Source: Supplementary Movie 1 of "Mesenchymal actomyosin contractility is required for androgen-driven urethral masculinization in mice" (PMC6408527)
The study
The authors culture slices of mouse embryonic external genitalia, with or without the androgen 5α-dihydrotestosterone (DHT), and use inhibitors and knockout mice to ask what actomyosin does in sex-specific development of the urethra. The tissue contains a midline urethral plate epithelium, with mesenchyme on both sides of it.

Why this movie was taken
It is part of the basic description of the slice culture. It shows a male slice cultured with DHT; by the general methods, slices are 150 µm thick, cut at E15.5 from ICR mice, and kept at an air-liquid interface with 10⁻⁸ M DHT. Single greyscale panel from a CV1000 confocal live-imaging system; it looks like transmitted light, and no fluorescent marker is stated. No structures are labelled in the frames. The printed clock runs from 0 to 1 day 20 h 59 min (about 45 h) over 200 frames, about 13.6 min apart if evenly spaced. Scale bar 76 µm.

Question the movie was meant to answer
Does the shape or arrangement of the urethral plate epithelium and surrounding tissue change in a male slice cultured with DHT, and if so how and when?

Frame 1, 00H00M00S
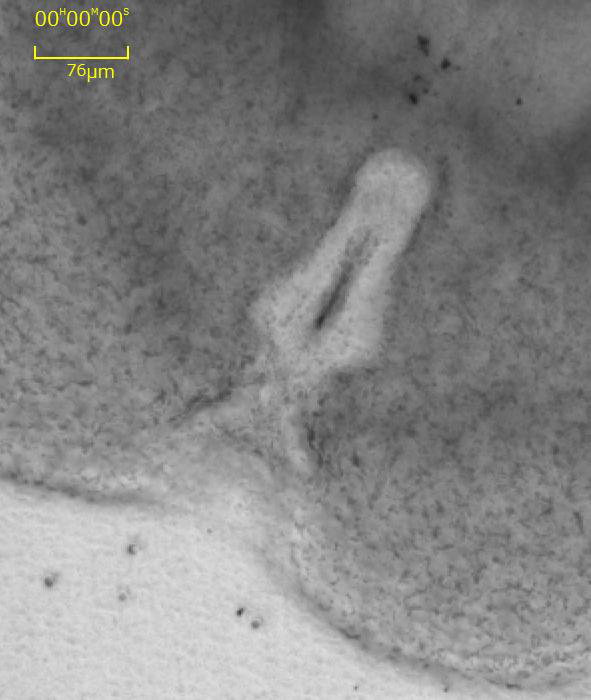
The embryonic genital slice holds a midline urethral plate epithelium, mesenchyme on both sides of it, and a surface epithelium. From other work, androgen receptor is present in the mesenchyme and the urethral epithelium, and only its loss from mesenchyme leaves the urethral folds hypoplastic (PMC9379613). In labelled mouse slices, mesenchymal cells move medially and fill the space beneath the urethra, which then loses its link to the skin (PMC11623300). Actomyosin could drive this by powering mesenchymal migration or by contracting the epithelium. This movie asks whether a DHT-treated slice remodels at all, and when; one unmarked slice without an untreated control cannot show that DHT or actomyosin is responsible.

At the start the plate has not been internalised. The epithelium, paler than the mesenchyme in unlabelled transmitted light, forms a club about 200 µm long, with a rounded, presumably dorsal end and a flared end toward the free edge, which I take to be ventral. A slit inside it, roughly 80 µm long, is probably the narrow urethral lumen. From the flared end, paler tissue continues toward a notch in the slice margin as two short diverging limbs, probably the remaining epithelial bridge to the surface. Dense mesenchyme flanks the plate and this bridge, but a clear continuous mesenchymal layer does not yet cross the midline beneath it.

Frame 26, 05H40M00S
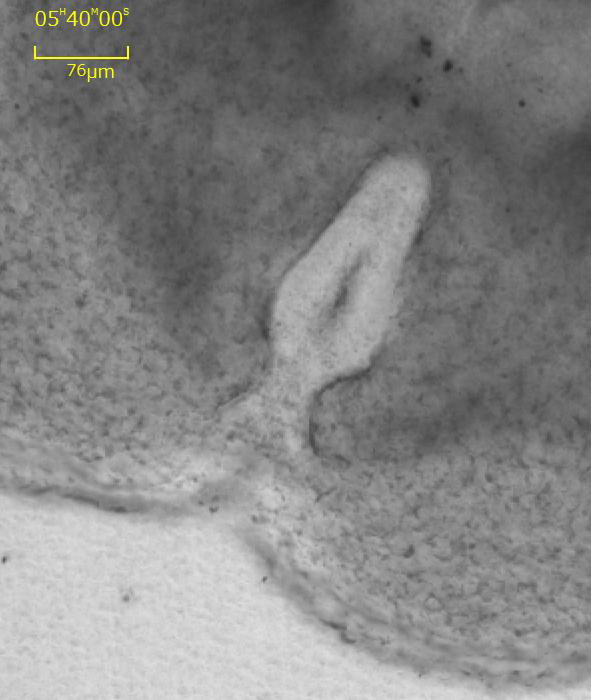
Mesenchyme is already moving toward the midline while the urethral plate remodels and stays joined to the ventral tissue, so internalisation has not happened. The flank beside the plate's angular shoulder advances medially at about 3.5–4 µm/h; the opposite flank moves only about 1–1.5 µm/h, and the plate hardly shifts, so this is not drift of the whole slice. Labelled mesenchymal cells also move medially in comparable slices (PMC11623300), but here active migration and bulk contraction of the cut tissue look alike.

Within about 2.5 h the ventral flare narrows into a distinct neck about 35 µm wide, which then re-widens to about 45 µm; no mesenchymal layer crosses it. The shoulder rounds off more gradually and the plate keeps its roughly 200 µm length. On the slower flank, mesenchyme bulges under the remaining corner with a sharp, curved border. Mesenchymal pressure, epithelial contraction, cell rearrangement or settling of the slice could each produce this shape. The lumen first looks more open, then shorter and fainter, suggesting its walls are changing shape, although focus could contribute.

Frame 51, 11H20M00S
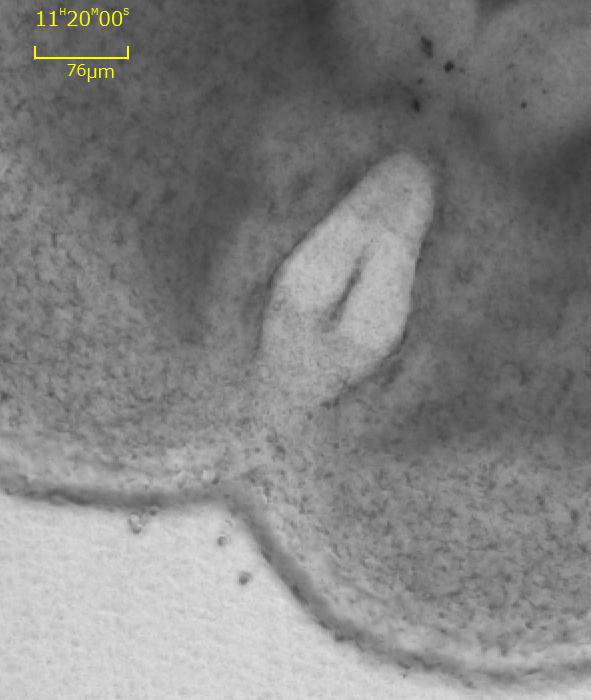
The plate's connection to the ventral surface is losing its definition, probably an early step in separation, while flanking mesenchyme keeps converging on it. The shoulder-side flank still advances medially at about 3.5 µm/h; the bulge-side flank moves at about 2.5 µm/h far from the midline but barely at all close to the neck. The neck does not pinch shut: it widens to about 60 µm by 9 h, and its bordering mesenchymal bulge flattens mainly between about 7.5 and 9.5 h, its sharp border being lost from the ventral end upward. By 11 h 20 min, granular tissue resembling the flanking mesenchyme lies between plate and notch. Mesenchymal cells may be entering the midline as the epithelial bridge disperses, but rearranging epithelium or a focal shift could look similar.

The plate broadens ventrally into a spindle, keeping its length near 200 µm. Inside it, the walls beside the slit become paler and the dorsal end greyer, so that by about 11 h a curved boundary sets off two lobes from a dorsal cap. This may mark denser packing of the epithelium around the lumen, or tissue at another depth. The surface epithelium now forms a sharper, apparently continuous edge across the notch.

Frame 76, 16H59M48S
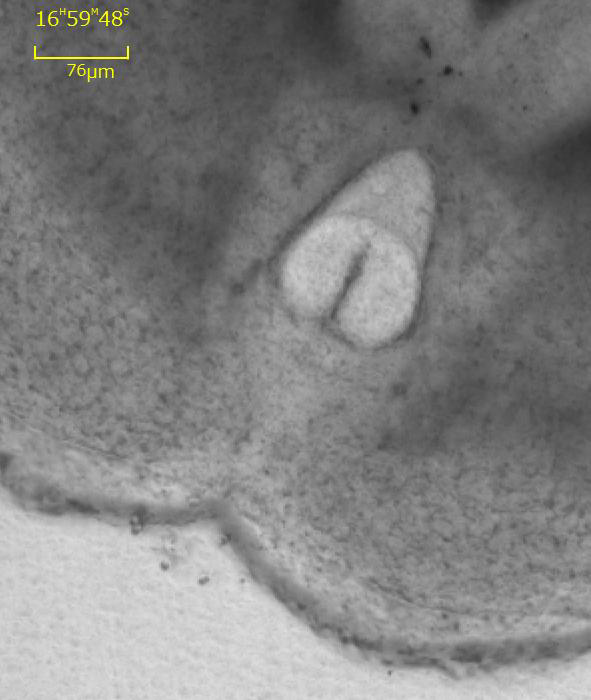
Mesenchyme now converges on the midline from both sides, at its fastest so far, as the plate separates from the ventral tissue and rounds into a compact two-lobed body. The flanks advance at about 4 µm/h on one side and 2–5 µm/h on the other, bringing tissue on opposite sides of the midline below the plate 40–60 µm closer together. Between about 12 and 15 h the tapered ventral part of the spindle loses its outline, shortening the well-defined plate from roughly 215 to 165 µm. The lobes barely shift dorsally, so the taper seems to be replaced or dispersed in place rather than pulled up into the plate. The convergence supports mesenchymal infilling, although dispersing epithelium or a change of focal depth could contribute. A paler midline column still marks where the bridge ran.

From about 12–13 h the surface epithelium around the notch also moves outward, by 15–20 µm, as expected if the narrowing tissue is displaced ventrally. Lobe rounding probably reflects surface tension in a cohesive epithelium released from its ventral attachment; actomyosin could supply it, but this is untested here. The slit now reaches the ventral border between the lobes, so my earlier reading of an enclosed lumen is uncertain.

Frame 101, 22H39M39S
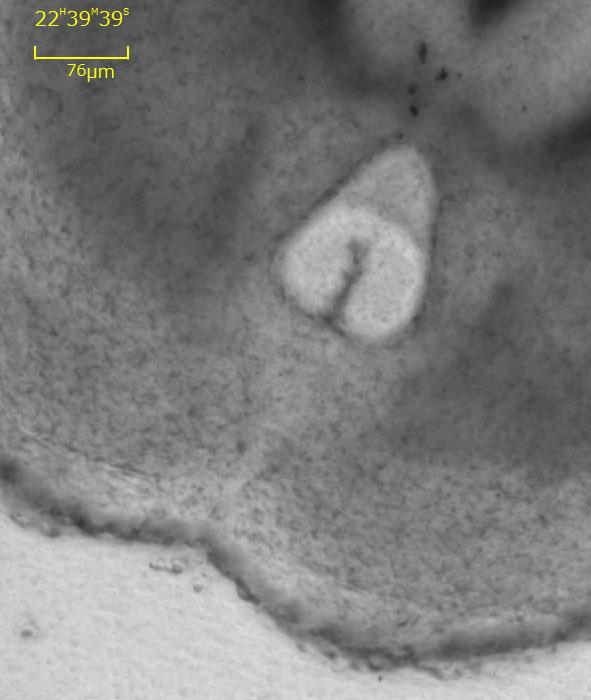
The ventral mesenchyme is narrowing across the midline and lengthening toward the surface while the separated plate roughly holds its size. Both flanks still advance medially at about 3–4.5 µm/h; the tissue below the plate shortens by nearly 20% across the midline and extends by roughly 10% along the plate's axis. This fits convergence pushing the groove out: the surface epithelium at the notch moves a further 20 µm or so outward and its angle opens, while the plate stays about 160–165 µm long. The gap between plate and surface therefore grows mainly by displacement of the surface, not retreat of the plate. Active mesenchymal migration or rearrangement could drive this, but tension along the surface epithelium or overall contraction of the slice could too.

The paler midline column narrows near the notch into a thin oblique strand as darker mesenchyme borders it more closely. This is probably a closing seam or residual bridge, so complete infilling is not established. From about 21 h the slit's dorsal end looks wider and irregular and one lobe becomes more angular, suggesting local wall remodelling rather than continued rounding, although focus may contribute. The slit still reaches the ventral border.

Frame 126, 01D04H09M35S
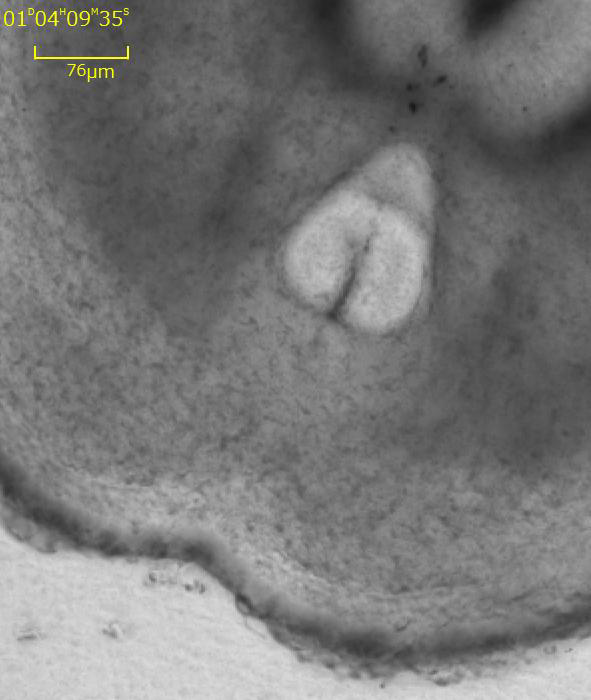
Converging mesenchyme is making the midline tissue between plate and surface look continuous, a sign of progress toward internalisation in this plane. The flanks still move medially, now at about 2–3 µm/h, and tissue points on opposite sides below the plate come 15–30 µm closer. The pale oblique seam near the notch is still traceable at about 25 h, fades by about 26.5 h and is no longer distinct at 28 h; granular tissue matching the flanking mesenchyme now crosses its path. Mesenchymal cells probably intermix as the last bridge disperses or is displaced, but a bridge remnant at another depth cannot be excluded.

The plate keeps nearly the same size and position, while the surface epithelium at the groove shifts outward by a further 5–10 µm and its corner softens. The tissue below the plate still narrows and lengthens slightly, so convergence again explains the shift better than plate retreat.

The epithelial lobes round up again after about 25 h, and the slit straightens and narrows dorsally, so the widening noted earlier was temporary. The walls are probably coming closer together, though the slit still reaches the plate's ventral border, so tube closure is not shown.

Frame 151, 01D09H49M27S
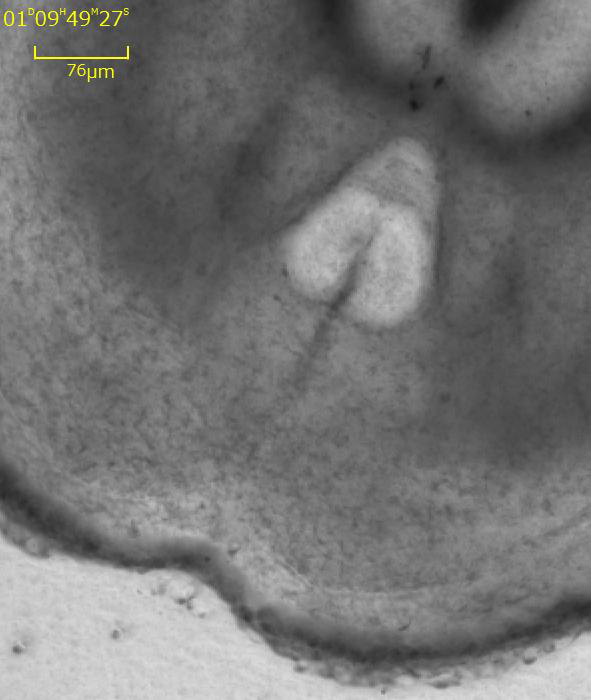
The midline beneath the plate is organising into a linear seam as mesenchyme arrives more slowly from both sides. From about 30 h a dark line emerges from the ventral mouth of the slit, lengthens toward the groove and reaches roughly 70–80 µm into the granular tissue by 33–34 h. The flanks still approach this line at about 1.5–2 µm/h, roughly half their earlier speed, so it lies where the two moving sides meet. That favours a front of condensing mesenchyme or a crease formed by sideways compression; a cleft or epithelial remnant along the former bridge, or a focal shift exposing one, remains possible. Its continuity with the slit leaves internalisation incomplete or uncertain.

The plate stays near 150–155 µm long, while its lobes become more angular and part slightly at their ventral ends, so the walls are not steadily closing. Dark, straighter borders along its flanks suggest changing tension or tissue packing. The surface epithelium moves only a few more micrometres outward, so the groove's flattening has slowed along with the convergence.

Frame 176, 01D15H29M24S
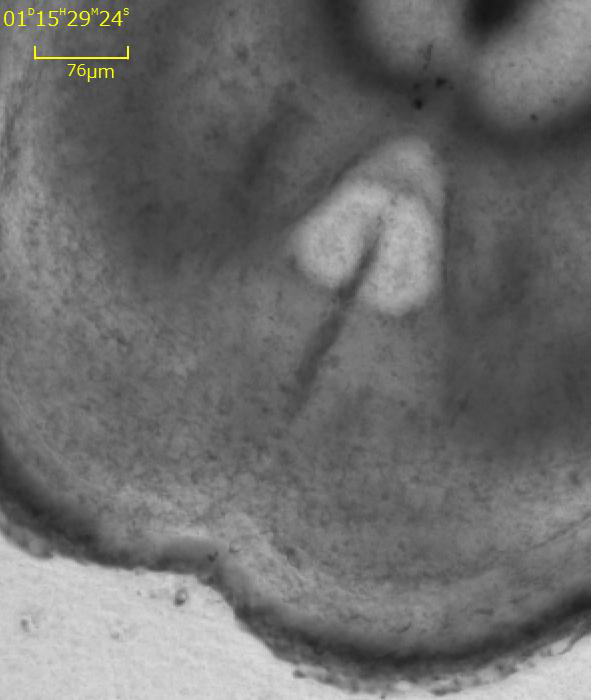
The midline seam beneath the plate is consolidating rather than being erased by infilling tissue. Between about 34 and 39 h, the dark line becomes darker and broadens from roughly 12 to 16 µm, with ragged edges, while its faint tip advances to about 110 µm beyond the lobes. The midline tissue around it also darkens more than the flanks do, as expected if cells brought in by convergence pack together or the slice thickens there. Mesenchyme still advances at about 2 µm/h on one side but at 1 µm/h or less on the other. These changes favour a compressed or condensed mesenchymal midline, but the seam stays continuous with the slit, so a cleft or epithelial remnant remains possible. The seam still fades well short of the groove.

The plate shortens only slightly, to about 140–145 µm, mainly because the lobes' ventral ends shift dorsally by about 10–15 µm while its dorsal tip nearly stays put. The lobes remain apart, so the epithelium is not closing into a tube here. Sideways compression could explain this, but actomyosin's role is untested. The surface margin barely moves, so the groove persists and internalisation remains unproven.

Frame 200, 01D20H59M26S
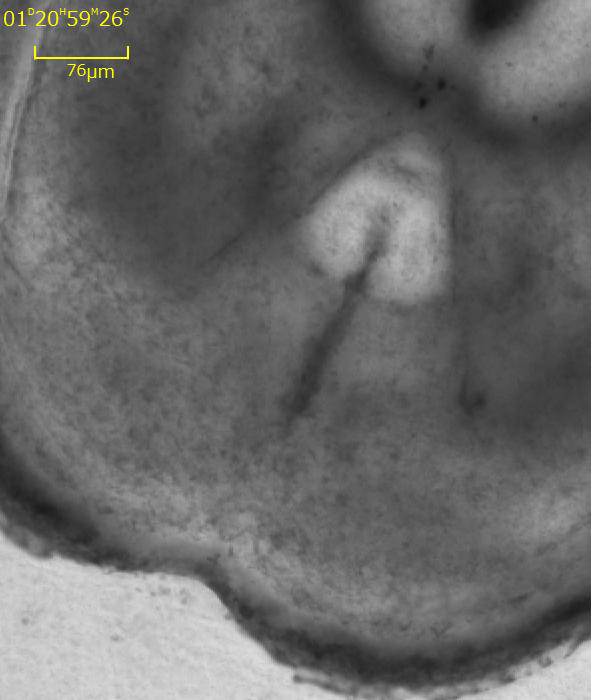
The remodelling slows to a near-plateau: mesenchyme still creeps toward the midline at only about 0.5–1.7 µm/h, the plate compacts slightly, and the seam consolidates without reaching the groove. The slice's lateral margin has drawn into view on the more mobile side, so the whole flank is narrowing; at least part of the convergence is bulk tissue movement, not only single cells migrating.

The plate's larger lobe loses its rounded ventral end, flattening and shifting dorsally by about 8 µm, mostly by 43 h. The dorsal tip holds nearly still, so the plate is now about 135 µm long. The seam darkens mainly toward its far end, and its tip stays more than 100 µm from the groove. The midline tissue around it keeps darkening, consistent with cell packing or thickening.

Inside the plate, the slit's dorsal part blurs and pales while the seam keeps its contrast, so a simple loss of focus across the plane is unlikely. The dorsal walls may be coming together, but the slit still meets the seam. Straight dark borders now extend from both flanks into the mesenchyme, probably marking condensation or compression folds. Complete tube closure is not shown, and roles for DHT or actomyosin need the controls.

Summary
In male external genitalia, mesenchyme normally moves beneath the urethral plate and separates it from the surface, leaving an internal urethral tube; labelled mesenchymal cells do this in comparable slices (PMC11623300). Here, mesenchyme moves medially throughout, first mainly from one flank at about 4 µm/h, then strongly from both between about 11 and 28 h, slowing to 2 µm/h or less after 34 h. Tissue points about 300 µm apart across the midline below the plate end about 120 µm apart. Meanwhile the plate narrows into a neck that re-widens rather than pinching off, becomes a spindle by 11 h 20 min, and loses its ventral taper between 12 and 15 h, leaving two lobes around a slit. From about 12 to 28 h the surface groove moves outward as the tissue below the plate narrows and lengthens. After about 30 h a dark seam extends from the slit along the line where the flanks meet, without visibly reaching the groove. The plate, initially about 200 µm long, ends near 135 µm. Active migration, tissue contraction and epithelial dispersal could all contribute.

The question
Partly answered. Both plate and mesenchyme change: frames at 0 h, 11 h 20 min and 22 h 40 min show the flared plate becoming a spindle, then a two-lobed body separated from the surface by granular tissue, while the flanks converge fastest between about 11 and 23 h. Frames at 33 h 49 min and 44 h 59 min show the midline seam. Internalisation looks substantial in this plane, but closure is not shown, because the slit still opens ventrally into the seam. In the paper's companion movies, which carry no treatment label in the frames, one slice with a compact two-lobed body converges strongly and another, with its plate still broadly joined to the surface, hardly converges. This links convergence to plate separation but cannot assign it to DHT or actomyosin.

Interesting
1. The flanks start moving hours before the taper disappears, and the ventral plate loses its outline without the lobes moving dorsally to match. Mesenchyme might displace, cover or disperse the epithelium. I am confident of the order, not of the cause. Mesenchymal and E-cadherin labelling with z-stacks, a cell-death reporter and local myosin inhibition in the flanks would help.

2. The dark seam appears about 15 h after the taper is lost, where the two moving sides meet. A similar dark midline wedge grows in the converging companion slice, which favours mesenchymal condensation or compression over an opening cleft; its identity is still unproven. Sectioning at 45 h with epithelial, mesenchymal and laminin stains would help, as would dye entry from the slit.

3. By about 11 h a curved boundary separates the lobes from a greyer dorsal cap, before the taper is lost. These may be epithelial regions differing in packing or stiffness, or simply tissue at different depths. My confidence is low. Optical sections with membrane and phospho-myosin labels, followed by local laser cuts, could test for different tension.

